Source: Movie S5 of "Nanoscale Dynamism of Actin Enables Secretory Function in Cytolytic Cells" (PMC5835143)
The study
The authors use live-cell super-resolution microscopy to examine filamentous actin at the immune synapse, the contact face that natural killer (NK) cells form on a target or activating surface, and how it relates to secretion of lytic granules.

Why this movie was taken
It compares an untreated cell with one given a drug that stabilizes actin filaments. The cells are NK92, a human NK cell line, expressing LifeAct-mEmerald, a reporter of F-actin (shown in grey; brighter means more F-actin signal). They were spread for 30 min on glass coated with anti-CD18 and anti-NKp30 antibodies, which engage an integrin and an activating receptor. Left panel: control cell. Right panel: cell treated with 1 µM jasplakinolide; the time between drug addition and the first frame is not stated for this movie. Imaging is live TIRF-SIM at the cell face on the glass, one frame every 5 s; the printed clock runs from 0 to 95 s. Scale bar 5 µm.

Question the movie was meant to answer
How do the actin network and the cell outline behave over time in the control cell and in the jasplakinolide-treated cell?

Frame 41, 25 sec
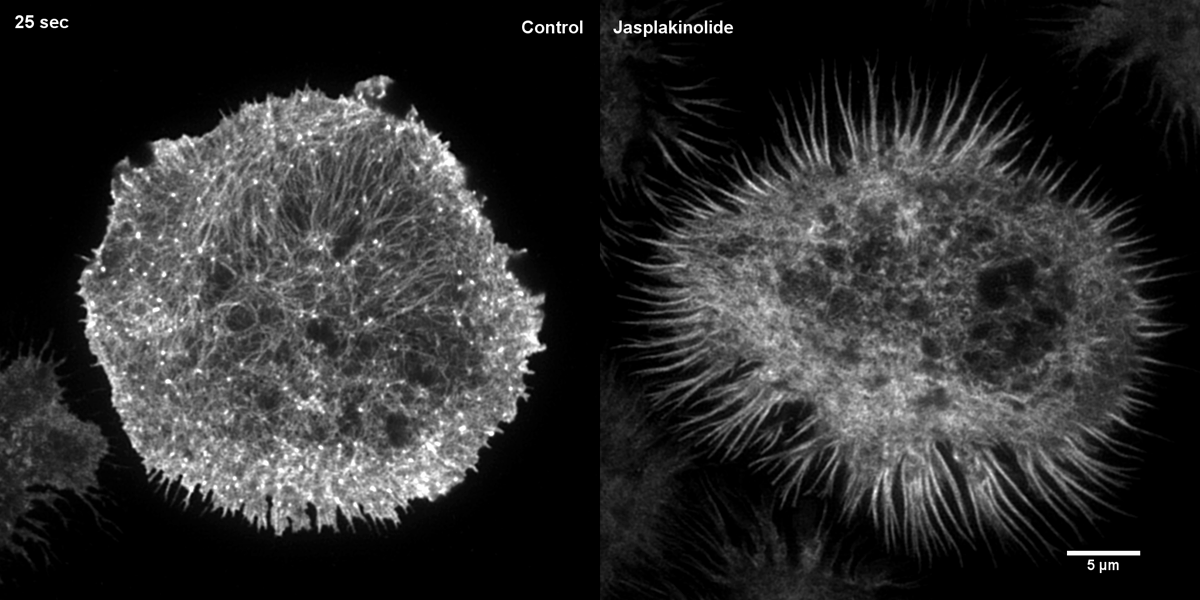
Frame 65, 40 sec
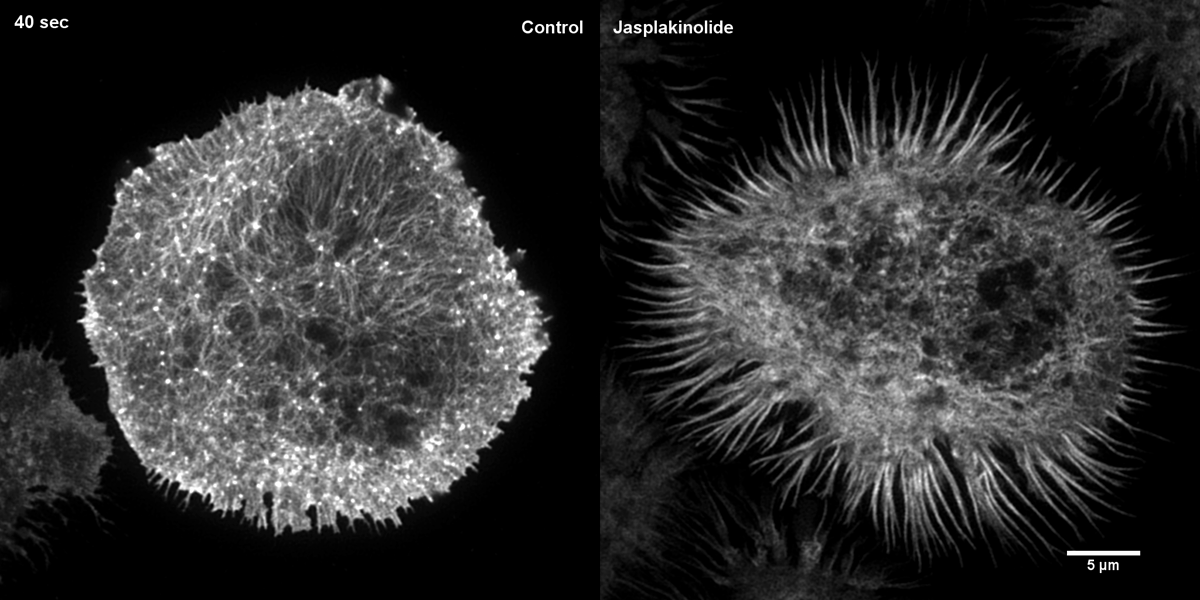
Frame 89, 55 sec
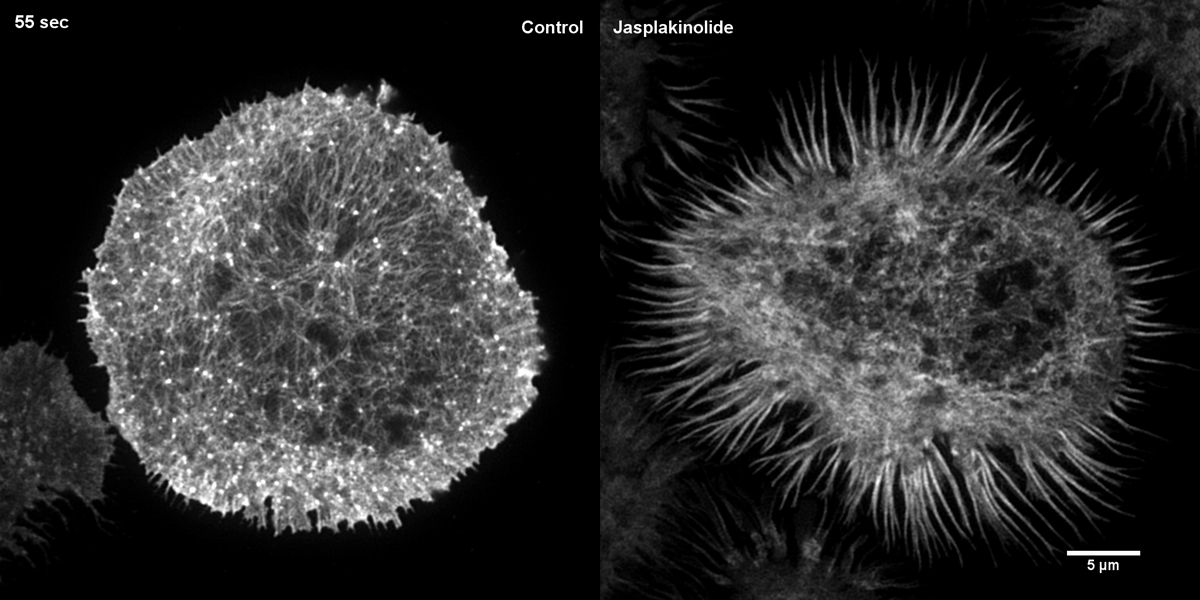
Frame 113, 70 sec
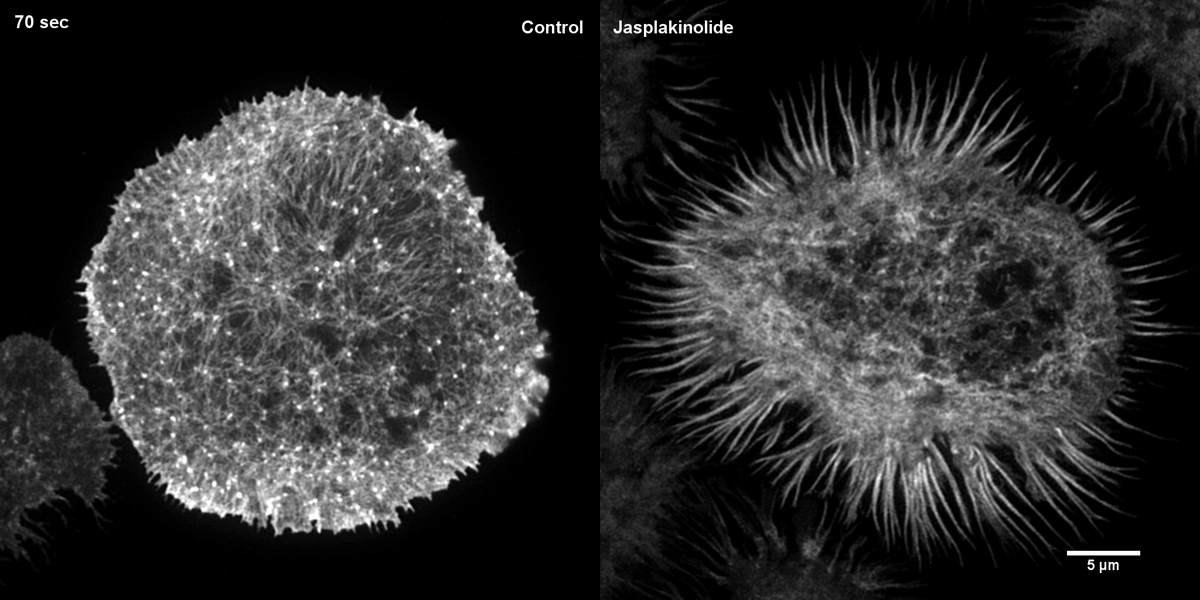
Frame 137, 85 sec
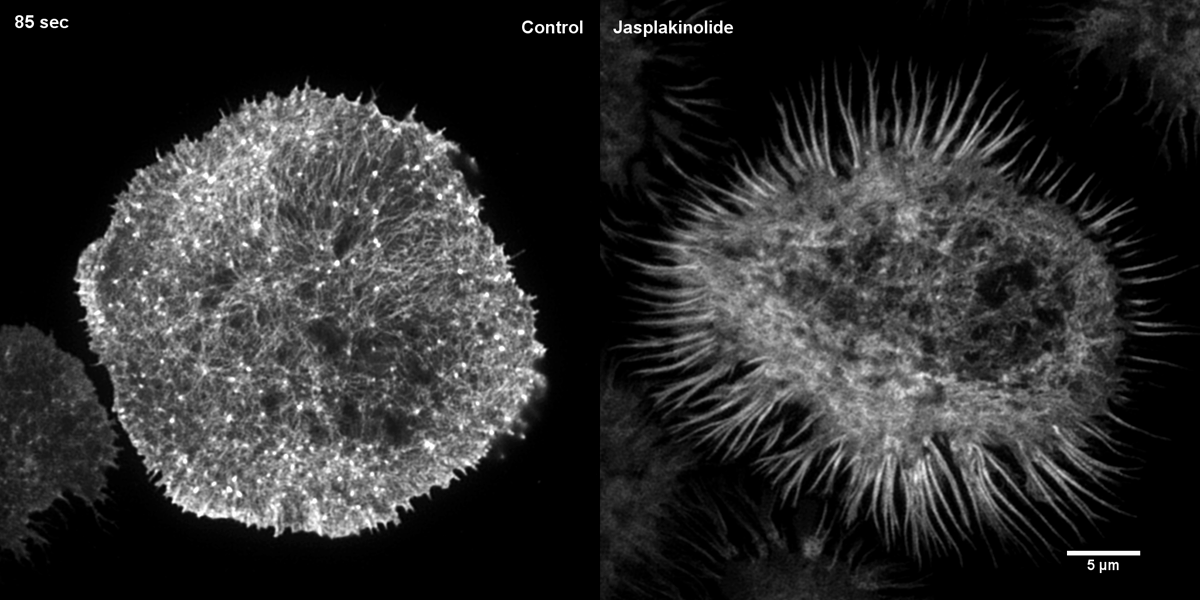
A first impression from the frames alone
The drug-treated body retracts at one end only, between spikes that stay in place, and then slows. Seen: the actin web between the spikes withdraws by about 2 µm, mostly between 20 and 75 s, then nearly stops. The spike tips hold, so more of each bundle is exposed. The rest of the outline and most spikes barely move. Known: in growth cones, jasplakinolide causes retraction between filopodia and this needs myosin II. Inference: residual contraction with no matching assembly pulls in the weakest sector, and the spikes there are partly retraction-exposed bundles rather than growing filopodia. The one-sidedness and the deceleration are unexplained. A cell merely frozen by stabilised actin should not move like this.

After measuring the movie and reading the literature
Drug-frozen actin mesh still contracts; one edge clears
In one natural killer cell whose actin was locked by a drug, the actin mesh was drawn inward from both ends, but the edge between the spikes pulled back about 2 µm at one end only; why that end gave way is not settled.

What cannot be settled comes first. One drugged cell is fully in view, with no membrane marker and no myosin block, so cause and generality are untested.

The observation itself is real in that 1 of 1 cell. The actin web between the spikes at the blunt end withdraws 2.1-2.2 µm in 95 s, the flanks less, and most of the far outline little. It begins before 20 s, runs at about 1.9 µm/min until 60 s and then slows to 0.65. The furthest spike tips hold, while shorter ones dim or shorten. A focus-like step at 30 s exaggerates one interval but cannot make the whole retreat. The control cell also loses up to 1.16 µm in one sector, but transiently and at a blebbing edge, and its area does not fall. Of four partly visible neighbours in the drugged panel, three lose no area and one may.

The first reader took the contraction to be one-sided. It is not: mesh a few micrometres inside the edge moves inward at both ends, by 0.27 µm on the right and 0.49 µm on the left, and hardly at all in the centre or in the control interior. Only the loss of the margin is one-sided.

Two stronger claims did not survive testing. A synthetic control showed that static spikes hide web motion from the tracker in the outer 2 µm, so I cannot say whether the rim slid, stretched, lifted or dissolved, nor whether its mesh slowed. And although the clearing sectors started dimmest, the link between dim web and retreat loses significance once that end is left out (rho -0.37, n = 15) and at coarser binning. The weakest-sector idea remains possible, not shown.

The paper reports the general event: the drug froze filament rearrangement despite overall contraction of the mesh, ascribed to enhanced myosin II activity, with the architecture sliding. Figure S3K shows this same cell, 6 min after drug, with gaps opening at the margin. Thus "a frozen cell should not move" is already answered there. Figure S4A argues against general cell death. The asymmetry, speed and slowing are not described in what I read. In growth cones the same drug clears actin between filopodia and retracts the edge as flow decays, and prior myosin II inhibition prevents it.

What is left is a small addition: two-sided contraction with one-sided edge loss, in one cell. The useful test is a membrane marker with the drug, with and without myosin inhibition, over many cells, mapping adhesion and initial web brightness against the sector that clears.

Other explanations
1. Lift-off from the TIRF field (15%): no membrane marker; against, spikes in the same sector stay sharp and in place.
2. Actin clearing under a membrane that stays attached: not separable here, can coexist with the main explanation; it is the usual result on sticky substrate in growth cones.
3. Weak adhesion or local disassembly, rather than thin web, chooses the sector: not excluded; the thin-web correlation rests on the right end itself.
4. Stronger pull at the blunt end (5%): against, at 2.2-3.5 µm depth the left mesh moves more (0.49 against 0.27 µm); left-end tracking was not separately validated.
5. Focus, drift or scaling (5%): one focus-like step, but retreat runs before and after it.
6. Ordinary local retraction unrelated to the drug (5%): control loses up to 1.16 µm in one sector, transiently; control total area does not fall.

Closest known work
PMC3281045 (opened): Aplysia growth cones, 0.5 µM jasplakinolide. Same: loss of veil actin between filopodia, edge retraction within minutes, decaying flow (time constant 2.99 min); attributed to persisting myosin II without edge assembly; blebbistatin prevents it. Differs: neuron, prior retrograde flow, filopodia buckle.
PMC5835143 (source, opened): overall contraction and sliding.
PMC9367451 (opened, passage): cites jasplakinolide arresting NK actin flow. PMC4956410 (opened, passage): only cites T-cell jasplakinolide work; Babich 2012 and Yi 2012 did not come up and were not read.
LEFT AS NEW: only that, in 1 NK92 cell, contraction is two-sided while margin clearance is one-sided.

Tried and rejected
Withdrawn after control: "edge outruns the rim mesh" and "only the right rim mesh slows". Weakened: "thinnest web clears first" (rho -0.55, n = 18; -0.37, n = 15 without the right end; at 30°, -0.33 and +0.15; fractional web loss against initial signal only -0.23 at 20°). Circular shifts as negative: 1 of 18, 1 of 24, 2 of 12 (the observed alignment counted). Rejected: drift; one-sided contraction. Discarded: the 0.65 threshold (mask broke). First tracking script failed on a library argument. Absolute intensity as a lift-off test: abandoned (histogram matching).

